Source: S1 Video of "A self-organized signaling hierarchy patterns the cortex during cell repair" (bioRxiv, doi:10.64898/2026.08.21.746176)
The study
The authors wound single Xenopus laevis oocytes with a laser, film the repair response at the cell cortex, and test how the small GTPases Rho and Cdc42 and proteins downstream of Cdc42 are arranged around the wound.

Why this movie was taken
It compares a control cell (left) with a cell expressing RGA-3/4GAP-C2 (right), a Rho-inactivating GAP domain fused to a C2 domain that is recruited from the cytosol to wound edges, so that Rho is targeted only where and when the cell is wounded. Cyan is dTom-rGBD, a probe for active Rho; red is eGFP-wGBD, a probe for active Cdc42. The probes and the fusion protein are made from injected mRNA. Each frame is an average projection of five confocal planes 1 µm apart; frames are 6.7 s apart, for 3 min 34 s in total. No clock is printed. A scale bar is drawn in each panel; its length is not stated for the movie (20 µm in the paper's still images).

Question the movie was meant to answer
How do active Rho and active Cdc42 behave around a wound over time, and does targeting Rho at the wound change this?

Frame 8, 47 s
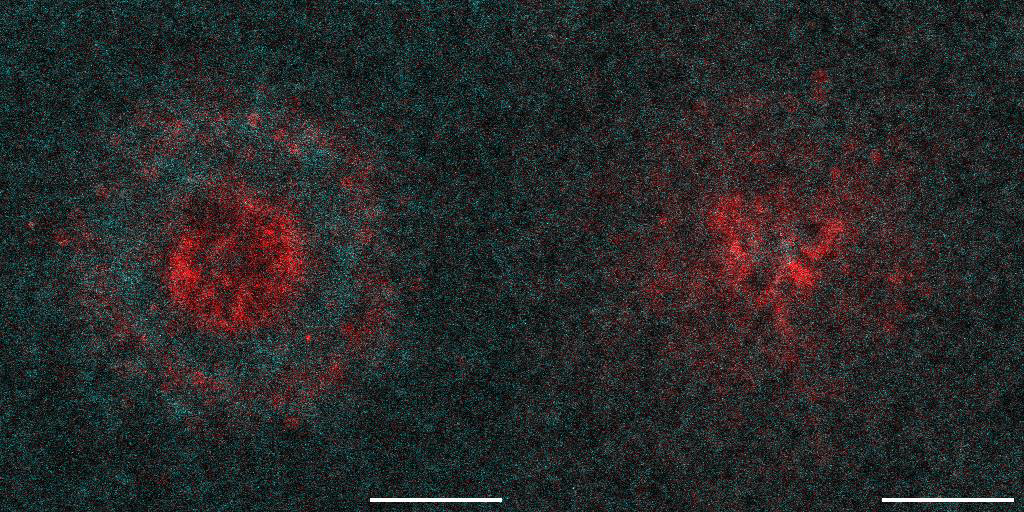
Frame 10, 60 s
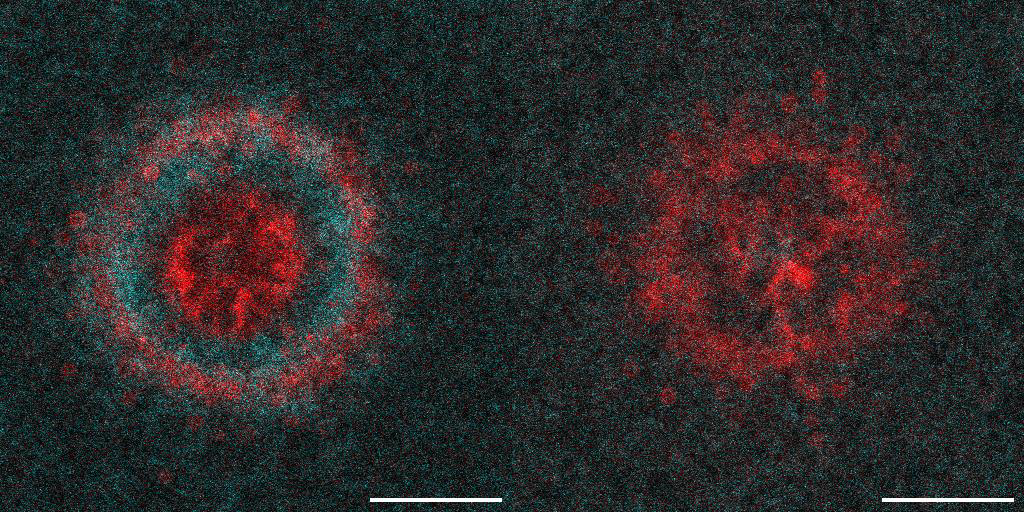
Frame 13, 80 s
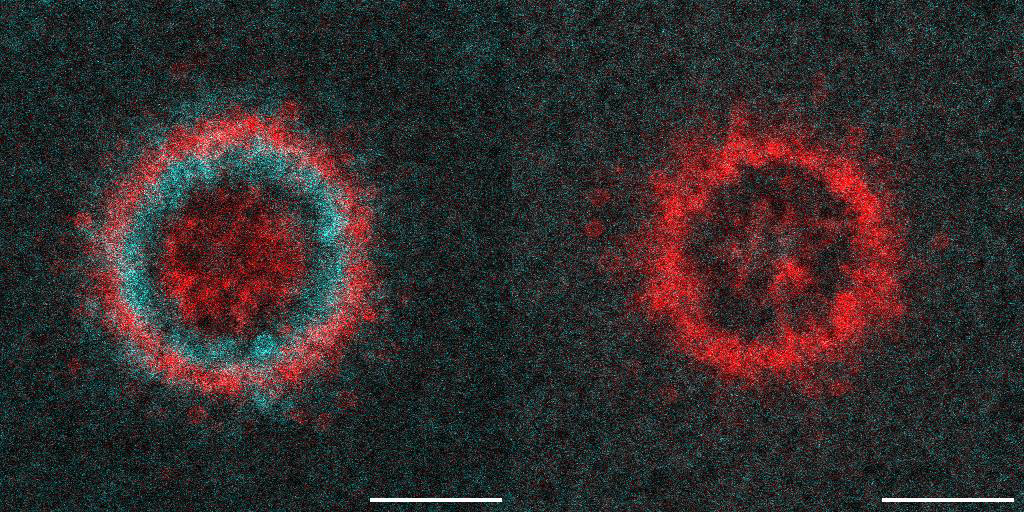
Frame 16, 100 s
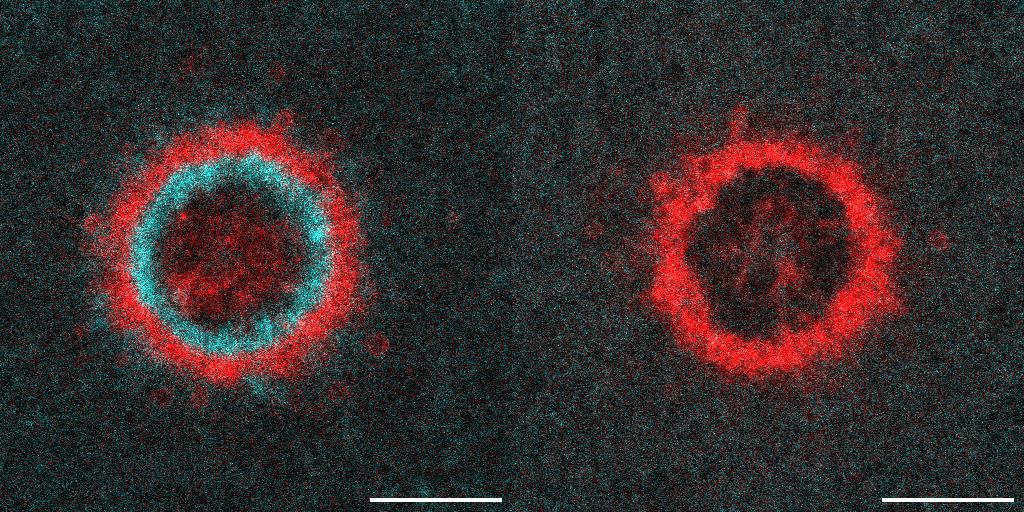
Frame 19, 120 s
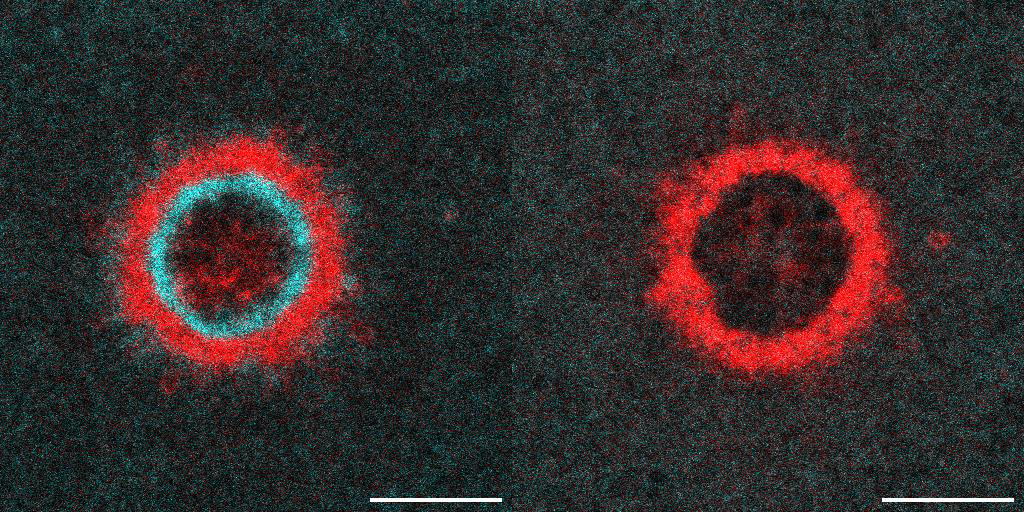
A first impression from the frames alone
Without a Rho zone, Cdc42 activates where Rho would lie and borders the cleared wound directly. Seen: the control has an active Rho band between the wound interior and active Cdc42. The GAP-C2 cell has no Rho band, and its Cdc42 ring starts straight at the edge of the cleared interior, at radii where the control has Rho. It begins as a diffuse, ragged halo and still becomes a strong ring with an empty centre by 80-100 s. Known: Abr, a Cdc42 GAP thought to be held in the Rho zone, limits Cdc42 there. Inference: active Rho sets the inner limit of Cdc42, while a separate Rho-independent rule excludes both from the wound centre. The second point is the less expected one. A smaller wound, or the C2 fusion acting on Cdc42 regulators, could also shift the ring.

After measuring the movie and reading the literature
Without Rho, Cdc42 ring borders dark wound interior
In the one filmed frog egg cell whose Rho was switched off at the wound, the ring of active Cdc42 lies at the edge of the dark interior instead of behind a Rho band, but the movie cannot tell whether Cdc42 moved into Rho's place.

Around a frog oocyte wound, active Rho normally forms a band at the wound edge and active Cdc42 a ring outside it. The first reader saw that, when Rho is inactivated at the wound, Cdc42 borders the cleared interior directly. The tests that would show Cdc42 moving inward (a membrane-marked edge, more size-matched cells, a GAP-dead fusion, Abr imaging) could not be run, and some indirect measurements went against it.

The observation holds in the one GAP-C2 cell filmed. The control Rho band reaches 71-111 grey levels above background at frames 13-20; the GAP-C2 cell stays at 0-2. The Rho-probe channel also shows a dark interior. In the GAP-C2 cell its edge lies within 0.5 um of the inner Cdc42 edge in 13 of 13 frames (14-26); in the control the two are 3.0-7.3 um apart, and still 5.7 um at frame 20, where the rings match in size. The border is measurable only from about 87 s. Overlap with the control's Rho radii is weak evidence, because the GAP-C2 ring is smaller from the start.

Whether Cdc42 moved is undecided. The distance from the central patch to the ring is the same early on (6.9 and 6.2 um at frame 11) and only 1-2 um smaller later. So the strip that would hold Rho may remain, dark and without Cdc42. None of five other movies shows a zero gap, but a Toca-1 cell comes within 0.7-1.4 um, while the Rho probe gives 4.4-5.4 um. Channel bleed makes the exact coincidence uncertain. There is no second GAP-C2 movie. One still of a C3-injected cell shows Cdc42 falling straight to the interior; line scans of GAP-C2 cells in Figs 5B and 7B show no consistent difference from controls.

The paper shows this experiment in Fig 2F-K, with unchanged Cdc42 width, raised activity and a ragged inner edge, and calls the boundary unaffected. It states the proposed cause as earlier work: Rho recruits Abr, which inactivates Cdc42 in the Rho zone, and Rho level sets the Cdc42 zone's position. Golding 2019 places inactive Cdc42 with Abr inside the active ring. The primary papers cited for this could not be read.

An empty centre needs no separate rule: it is the wound itself (inference).

Verdict: a real arrangement in one cell, expected from known crosstalk; cause and inward movement untested.

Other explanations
Rival 1, no shift: the strip that would hold Rho is still there, free of Cdc42 and dark in both probes. For: early patch-to-ring gap unchanged, patch and dark-area edges separate in GAP-C2, darkening follows ring formation, Toca-1 control (a Rho zone there is expected, not imaged). Against: no cell without Rho suppression reaches zero; cortactin 2.1-2.8 um; later patch gap 1-2 um smaller in GAP-C2. About 40%.
Rival 2, smaller wound or stalled closure. For: ring smaller from the start and closes slowly; ring sizes vary widely between movies. Against: does not give the near-zero gap at matched frame 20. Explains the same-radius claim; for the border claim about 10%.
Rival 3, the C2 or GAP fusion acting on Cdc42 regulators or lipids. For: no GAP-dead or C2-only control found. Against: one C3 still looks alike. About 5%.
Rival 4, bleed-through or display making the edges coincide. For: bleed could supply much of the cyan contrast at the ring. Against: removing it moves the dark edge outward, and no display mixing. About 5%.
The inferred Rho-independent rule for the empty centre is not needed: the centre is the wound itself (inference), and the probe still labels a patch within it in both cells.

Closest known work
Nearest opened: the source preprint 10.64898/2026.08.21.746176 (no PMC id). Same: same cells, and it states Abr-based exclusion, Rho control of Cdc42 position and a Cdc42 zone adjacent to the wound as earlier results. Differs: calls the boundary unaffected and does not plot ring-to-edge distance.
PMC6910828, Golding 2019 (opened, passages only). Same: oocyte wounds; inactive membrane Cdc42 extends inside the active Cdc42 ring and coincides with Abr; Abr overexpression lowers active Cdc42. Differs: in the passages read Rho is not suppressed to see Cdc42 move.
Refs 24 and 33 themselves were not read: searches did not return them, and guessed ids PMC8351735 and PMC2171735 were not in the open collection.
Left as new: only the offset between ring and dark interior, in 1 cell.

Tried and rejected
Absolute-radius comparison (ring sizes differ). Scale bar in a check wrong, replaced in a check. Control frame 10 inner edge in a check locked on to the central patch, not used. First plot digitisation failed, redone. Fine-scale pixel correlation for bleed rejected because channels share pixel noise (compression is the likely reason, inferred); the 3-10 px band used instead still shows shared noise far from the wound. Dark-area edge before frame 14 in GAP-C2 too shallow. Withdrawn after rechecking: the claim that Figs 5B and 7B repeat a direct Cdc42 drop specific to GAP-C2 cells, and the use of signal just inside the ring as evidence.

